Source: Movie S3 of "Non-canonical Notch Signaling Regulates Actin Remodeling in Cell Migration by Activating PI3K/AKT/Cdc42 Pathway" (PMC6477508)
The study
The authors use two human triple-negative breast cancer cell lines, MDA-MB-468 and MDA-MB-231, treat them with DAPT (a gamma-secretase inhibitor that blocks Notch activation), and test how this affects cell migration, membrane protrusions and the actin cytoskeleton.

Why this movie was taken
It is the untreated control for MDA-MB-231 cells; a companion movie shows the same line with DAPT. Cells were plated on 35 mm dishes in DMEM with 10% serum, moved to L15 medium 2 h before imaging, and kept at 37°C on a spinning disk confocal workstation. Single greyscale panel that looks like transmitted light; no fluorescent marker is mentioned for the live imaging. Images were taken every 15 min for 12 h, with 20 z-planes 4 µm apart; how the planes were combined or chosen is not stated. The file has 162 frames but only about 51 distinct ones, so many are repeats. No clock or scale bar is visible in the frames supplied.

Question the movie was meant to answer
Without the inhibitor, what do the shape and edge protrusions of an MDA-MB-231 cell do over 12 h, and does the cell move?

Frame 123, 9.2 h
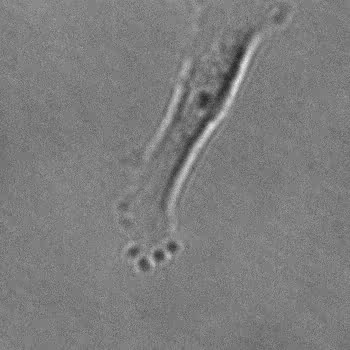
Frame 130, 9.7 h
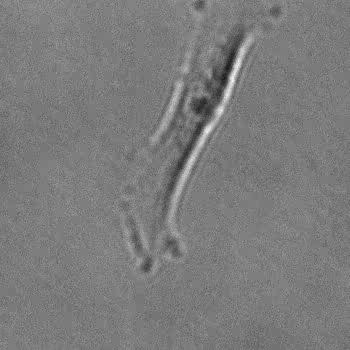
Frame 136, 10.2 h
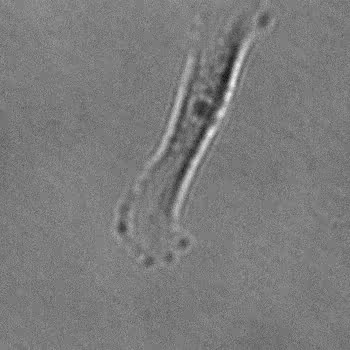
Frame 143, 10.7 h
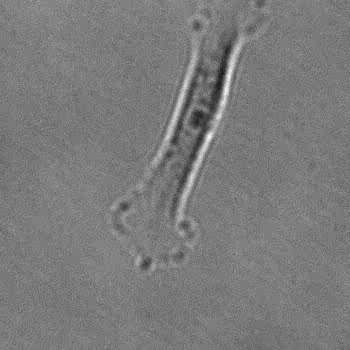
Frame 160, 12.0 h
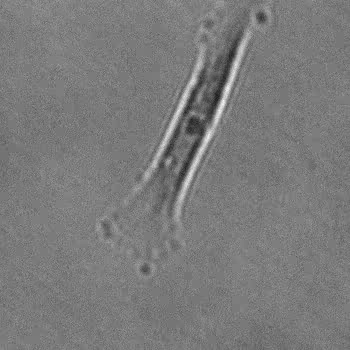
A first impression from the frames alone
One dark spot at the fan's apex stays almost fixed while ruffles on both sides form and vanish. Seen: from about 9.2 h to 12.0 h the lower fan almost always has a compact dark, haloed spot at its furthest point. Its sideways position hardly changes and it moves only slightly along the axis. Over the same period the two corners flare, lose ruffles and regain them, and the sheet shrinks and widens. My notes described short-lived anchors and a cycling fan, but this point behaves like a long-lived one. Inference: a stable adhesion or polarity focus may pin the apex, so the fan pivots and reshapes around it without advancing. Repeated ruffling at the same convex point, or a particle stuck to the membrane, could look the same.

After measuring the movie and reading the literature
Fan-shaped cell edge keeps one fixed tip
In one untreated breast cancer cell, the farthest tip of a fan-shaped protrusion stayed within a few pixels in all 12 images over almost three hours while the edge on both sides came and went, but the tip faded and pulled back at least once and then returned, so it looks more like a re-used spot on the dish than one lasting object.

The test that would settle the mechanism, an adhesion marker at 10-30 s, cannot be run on this movie, and the repeat in the companion cell is fragile. What follows is one fan in one cell.

An untreated MDA-MB-231 cell ends its 12 h movie long and two-ended, its lower end opening into a small fan. The first reader saw one dark spot at the fan's furthest point that hardly moved while ruffles flanked it. That is there. In 12 of 12 distinct images from frames 123-160 a spot marks the tip, SD 1.7 px sideways and 4.4 px axially; the left corner wanders 7-8 px. A test that does not pick the extremum finds the same place, (146,265), holding a spot in 10 of 12 images against a chance median of 6 (p about 0.001; p 0.0025-0.032 under other settings; post hoc). Drift is about 2 px.

The tip is not one unchanging thing. It travelled with the advancing edge until frame 123, so it is not debris lying on the dish. It weakens at 136. At 157 the whole fan is blunt and faint and the tip lies 12 px back; by 160 it has returned to within a few pixels.

Nor does it simply follow the cell's long axis. Projected to the tip's level, the axis swings 18 px while the tip stays put (r = 0.10, 12 images). That favours a site fixed to the dish over plain geometry, though the curved body makes the projection rough.

How general is it? Not established. In the same cell an early lower tip may do the same (9 of 11 images, p = 0.01), but four other end windows do not (p 0.07-0.46). In the DAPT cell two of three tail windows are positive, but p rises to 0.05-0.44 under other settings. Five of five broad lamellipodium windows are negative. The MDA-MB-468 movies were not measured.

My reading is a stalled end, anchored at or near its point, where the edge ruffles repeatedly. Recurrence is seen; the anchor is inferred. One continuous adhesion seen as the spot is unlikely.

The passages of the paper I read do not describe this. Figure 6A shows this cell but stops at 8 h, before the episode, and Figure 7 is a drawing. The nearest result opened, PMC4167701, has sheets cycling beside stable filopodial adhesions in fibroblasts. What remains new is an hours-long re-used tip in one cancer cell: a modest case of a known kind.

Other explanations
(1) Geometry only: ruffles favour the convex end of an elongated cell, with no anchor. About 25%. For: the furthest spot is picked by definition; the spot blinks; r = 0.05 between its position and darkness. Against: recurrence that does not pick the extremum; the axis projection moves 18 px without the tip, though the body curves, so this extrapolation is rough. (2) One continuous long-lived adhesion or polarity focus that is itself the spot (first reader's form). About 7%. For: present in 12/12 images. Against: contrast falls to 16 and the spot shifts 12 px at 157; adhesions are not usually seen as haloed dark spots in transmitted light (established knowledge). (3) Particle on the dish. About 1%. The site was empty at 113-116 and the spot moved 12 px; a true dish particle has zero positional SD and CV 0.04. (4) Particle stuck to the membrane. About 3%. It would move with the edge, but should not fade along with the fan's other ruffles at 157. (5) Chance or choice of fan: about 3%. One fan chosen by eye, several windows tried. (6) Repeats, drift, focus. Below 1%.

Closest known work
Nearest: PMC4167701 (opened in passages; fibroblasts). Filopodia shaft adhesions mature where the lamellipodium beside them cycles through protrusion and retraction and stops at the adhesion's distal end. Same: a stable site with a cycling sheet beside it. Differs: adhesions imaged with beta3-integrin during spreading. Left as new: hours-long recurrence of a ruffling tip at one dish position in one elongated MDA-MB-231 cell. PMC2535565 (opened): apexes of a festooned lamellipodium/lamellum boundary coincide with stress-fibre ends, likely focal adhesions; an internal boundary, not the free edge. PMC3237434 (opened): adhesions and lamellipodia at corners of square islands; imposed shape and PDGF. PMC7465517 (opened): new pseudopods start near earlier ones (positional memory); mainly Dictyostelium, far shorter events. PMC7407199 (abstract only): WAVE complex, lamellipodia and nascent adhesions.

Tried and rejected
Dish particle. Drift, focus and repeated frames. Extremum selection as sole cause. Tip simply following the body axis (a first ridge trace in a check jumped between the two body edges and was discarded after inspection). Link between spot darkness and edge advance: r = 0.05. Generality: my first draft said the behaviour goes with narrow cell ends, drug or no drug; withdrawn, because 4 of 5 other V3 end windows are negative and the Video 4 positives depend on settings. Static dish speck at (335,220) in Video 4 excluded after it topped the first scan. Body granule control jumped between granules and was not used. A check returned nothing and a check crashed midway; those tests were rerun in a check.

